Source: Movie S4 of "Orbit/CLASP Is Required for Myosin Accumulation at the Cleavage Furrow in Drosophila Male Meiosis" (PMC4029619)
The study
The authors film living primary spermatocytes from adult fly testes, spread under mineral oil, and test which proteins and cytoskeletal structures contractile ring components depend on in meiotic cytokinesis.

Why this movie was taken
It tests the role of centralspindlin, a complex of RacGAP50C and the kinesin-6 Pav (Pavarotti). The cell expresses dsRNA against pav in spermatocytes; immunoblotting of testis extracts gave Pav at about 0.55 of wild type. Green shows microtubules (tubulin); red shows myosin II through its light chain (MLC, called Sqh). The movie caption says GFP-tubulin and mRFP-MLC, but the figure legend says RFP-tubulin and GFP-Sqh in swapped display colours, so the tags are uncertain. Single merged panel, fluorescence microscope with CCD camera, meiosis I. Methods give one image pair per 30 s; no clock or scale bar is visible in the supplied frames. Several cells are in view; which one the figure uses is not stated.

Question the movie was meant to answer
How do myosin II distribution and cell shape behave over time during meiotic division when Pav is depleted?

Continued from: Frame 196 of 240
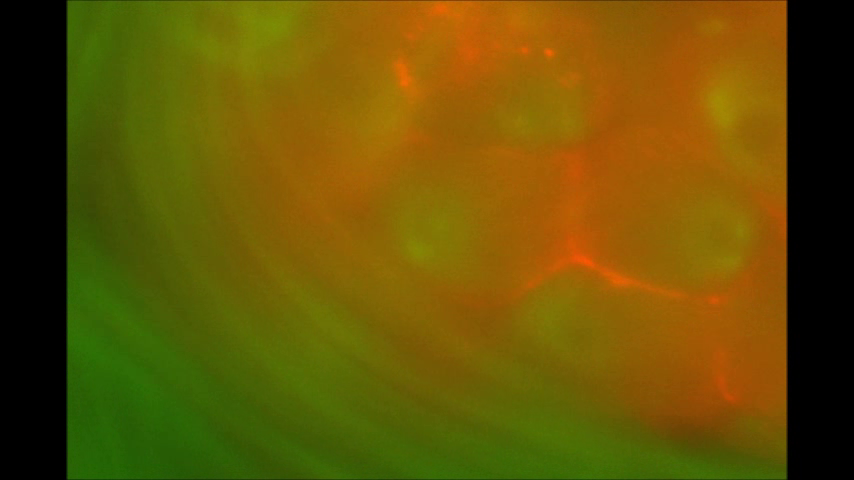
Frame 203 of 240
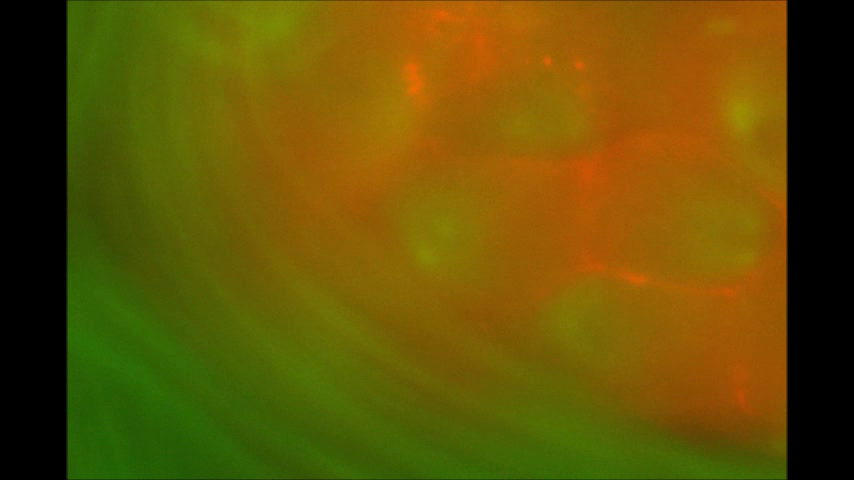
The upper spermatocyte keeps its myosin II band but again makes no clear progress in narrowing the furrow. The band is now strongest just inside the notch and fades toward the other side, where the V has blunted and lost most of its myosin, including along one arm. Meanwhile, the cortex bulging beside the notch becomes visible again. One side sharpens as the other fades, as it has before, so a tilted focal plane is more likely than myosin release. The furrow's persistent width is the firmer sign that this ring is weak with Pav reduced.

The tubulin pairs remain at both poles with little change in spacing, and the fainter focus of one pair has brightened to match its partner. Two foci per pole that last through a focus shift are probably centrosomes rather than chance overlaps.

The lower spermatocyte's bright points sit roughly 10% farther apart and are dimmer, the upper one barely visible, with almost no band between them. A fifth step without narrowing favours ring relaxation, although general blurring prevents certainty.

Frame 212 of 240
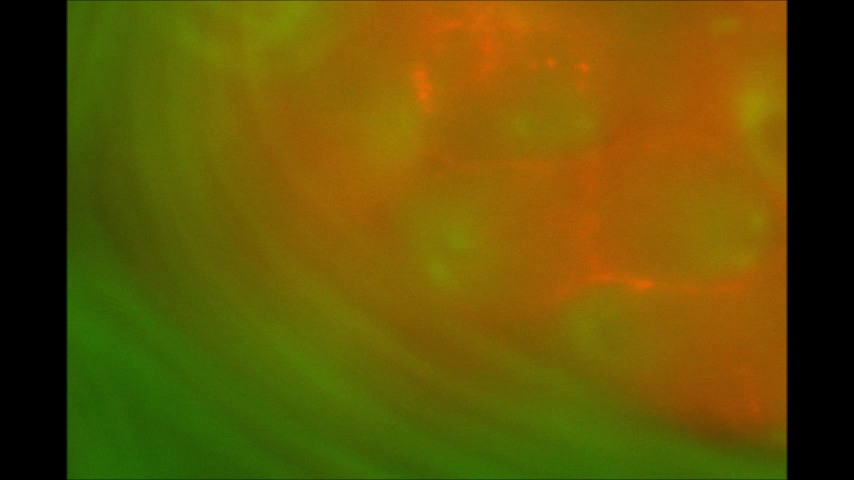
The upper spermatocyte looks late in meiosis I, with its furrow still wide open. Its tubulin pairs are separating at both poles, by roughly a fifth at one and less at the other, and the cell above it shows two similar foci also moving apart. Centriole pairs are known to separate from anaphase I in fly spermatocytes [PMC8870657], so the centrosome cycle seems to run on in several cells of the cyst while this furrow makes no progress.

Its myosin II band still spans the equator, but the notch has faded while the opposite V is sharp and bright again, the same alternation that points to focal tilt. The gap looks wider, perhaps by a fifth, so relaxation is possible, though the notch's edge is now hard to place.

The lower spermatocyte's ring fades further: its lower point is a weak smear, no clear band remains, and the opposite point can no longer be picked out, so its width cannot be measured. Regression with Pav reduced fits, but defocus could still hide a surviving ring.

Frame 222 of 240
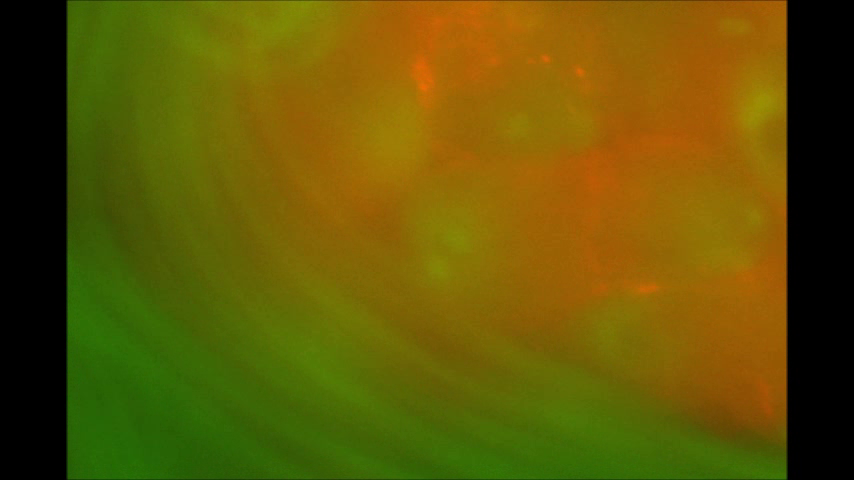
The upper spermatocyte's furrow makes no visible progress, and its myosin II now appears only as a broad, weak band between the poles. The sharp V has gone, along with most of the lower-flank myosin on either side, while a diffuse patch at the notch side and the arched cortex beside it stay visible. Because equatorial and non-equatorial cortex fade together in one step, a shifted focal plane is likelier than selective ring disassembly, so regression cannot be claimed. One compact myosin patch survives on the lower flank just beyond the V. It has marked that border since the furrow formed, so it belongs to the upper cell's shared flank and not to its ring or to the lower cell's.

Two tubulin foci persist at each pole with little change in spacing, which still fits separating centrosomes.

In the lower spermatocyte, the lower myosin point is a slightly clearer streak, suggesting defocus contributed to its last fading. Its former partner is not visible and no band joins it, so the ring's width can no longer be read. Relaxation with Pav reduced remains plausible, though unproven.

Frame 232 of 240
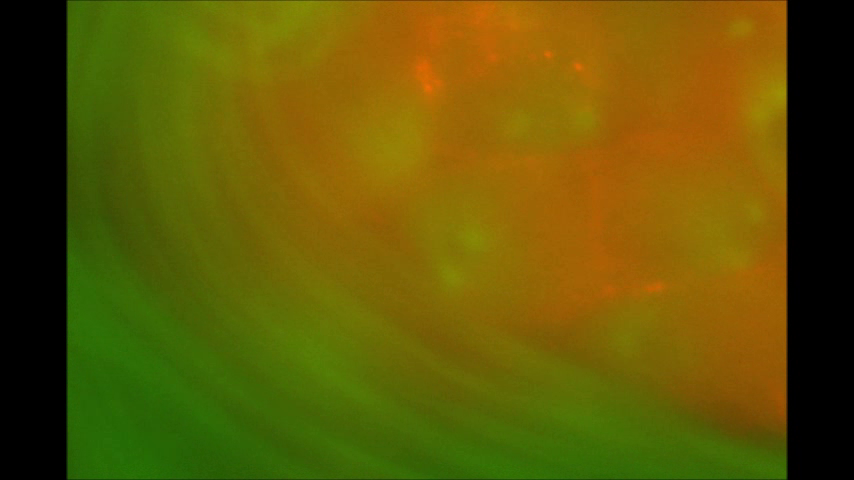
The upper spermatocyte seems to carry on with its centrosome cycle while its furrow stays wide. The two tubulin foci at each pole are now roughly 20% farther apart, and at the pole where they first resolved their spacing has nearly doubled over several steps. Such gradual movement at both poles is hard to explain by focus, so the centrosomes are probably separating. Its myosin II band persists as a thinner, straighter line across the equator, and a small point has reappeared on the lower flank where the V was, as the diffuse notch patch fades. The last weakening was therefore mainly defocus, not ring loss; the band is retained without visible narrowing. The compact patch on the flank just beyond it also stays.

The lower spermatocyte's remaining myosin streak has moved to the edge of view and dimmed, with no partner or band, so its ring can no longer be followed. Whether it relaxed or simply left focus cannot be settled from here.

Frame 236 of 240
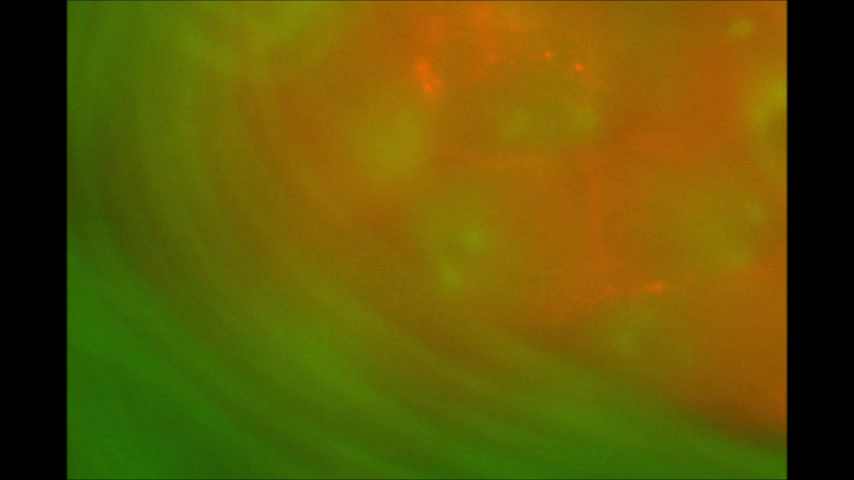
Neither spermatocyte visibly changes here. The upper cell keeps its faint myosin II line across the equator, the compact myosin patch on its lower flank, and two separate tubulin foci at each pole. The lower cell's ring is not in view. Because the movie repeats one exposure in this stretch, the stillness shows neither that the furrow is stable nor that the centrosomes have stopped separating.

The reading of the previous note therefore stands: with Pav partly depleted, myosin could gather at the equator and contract for a time, but neither cell has been seen to settle into the small, stable ring that would become a ring canal. In the upper cell, the band persists across a wide furrow; in the lower cell, the ring narrowed, then widened and was lost at the edge of view. Too little centralspindlin to sustain the ring would explain both outcomes, but within this movie that remains a guess.

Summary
Spermatocytes divide by setting two asters apart and gathering myosin II at the equatorial cortex between them. Centralspindlin (Pav with RacGAP50C) is thought to help signal this position. The ring normally constricts without cutting the cells apart and remains as a ring canal [PMC8870657]. Pav is only partly depleted here. Times are frame numbers: the movie holds about 25 exposures, each repeated for roughly ten frames, and elapsed time is uncertain.

At frame 1 myosin marks cell borders, with no equatorial band. By frame 61 the upper spermatocyte has elongated between two asters, with myosin broadly along both flanks and weak at the poles. By frame 91 no bundled microtubules can be made out between its asters. By frame 107 myosin concentrates near its equator.

Both followed cells then narrow. The lower cell's paired myosin points come about 60% closer between frames 99 and 157. The upper cell narrows by roughly 30% by about frame 165, at first mainly from one side, and changes little until about 196. The lower points then spread apart and their band fades (174–203), after which the ring is lost near the edge of view. The upper cell keeps a faint band across a wide furrow to the end. Its tubulin foci meanwhile separate in pairs at both poles (186–232), suggesting the centrosome cycle continues. Late blurring limits both readings.

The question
The movie answers this partly. With Pav reduced, myosin II still reaches the equatorial region (frame 107) and cells begin to furrow (126–157), so residual Pav, or another pathway, supports recruitment and initial contraction. Much myosin remains along the flanks (107, 149), but in the paper's control film (Movie S3) myosin also passes through a broad flank stage and keeps some on a shared border, so uneven focusing alone is not a clear defect. Two differences stand out. Control cells show distinct microtubule bundles between the asters as furrowing starts, whereas none are resolved here (91–147), although the haze is heavier. A control ring (Movie S6) narrows to a small ring and holds; here the upper band still spans a wide furrow (196, 236), and the lower ring narrows but then widens (174–203). Failure to hold a ring is therefore the best reading, but permanent failure is unproven because focus worsens and the lower cell drifts out. Its second pole shows only as a myosin-poor zone at the edge of view. Without a per-cell Pav measurement, the defects cannot be assigned firmly to Pav loss.

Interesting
1. Tubulin foci become paired at both poles of the upper cell, and one pair's spacing nearly doubles while the furrow stays wide (186–232). A pair in the cell above also moves apart. Centriole separation normally begins in anaphase I [PMC8870657], so the centrosome cycle may run on schedule regardless of cytokinesis. Fairly sure of the separation, less of its cause; a centriole marker with a DNA label, followed into meiosis II, would test it.

2. The upper furrow starts one-sided, and its lower flank bends as the neighbouring cell reshapes (126–165). Contacts may resist or redirect ingression, so some asymmetry could be mechanical rather than a signalling defect. Moderately sure of coupling, unsure of cause; compare isolated with touching cells, or cut the shared border by laser, in control and depleted cells.

3. Compact myosin points persist close together in the cell above the upper spermatocyte (196, 236), beyond its pair of tubulin foci. They could be a small ring seen edge-on, such as a ring canal, or mere cortical clusters. Low confidence; z-stacks with anillin or septin and a membrane marker would distinguish these.

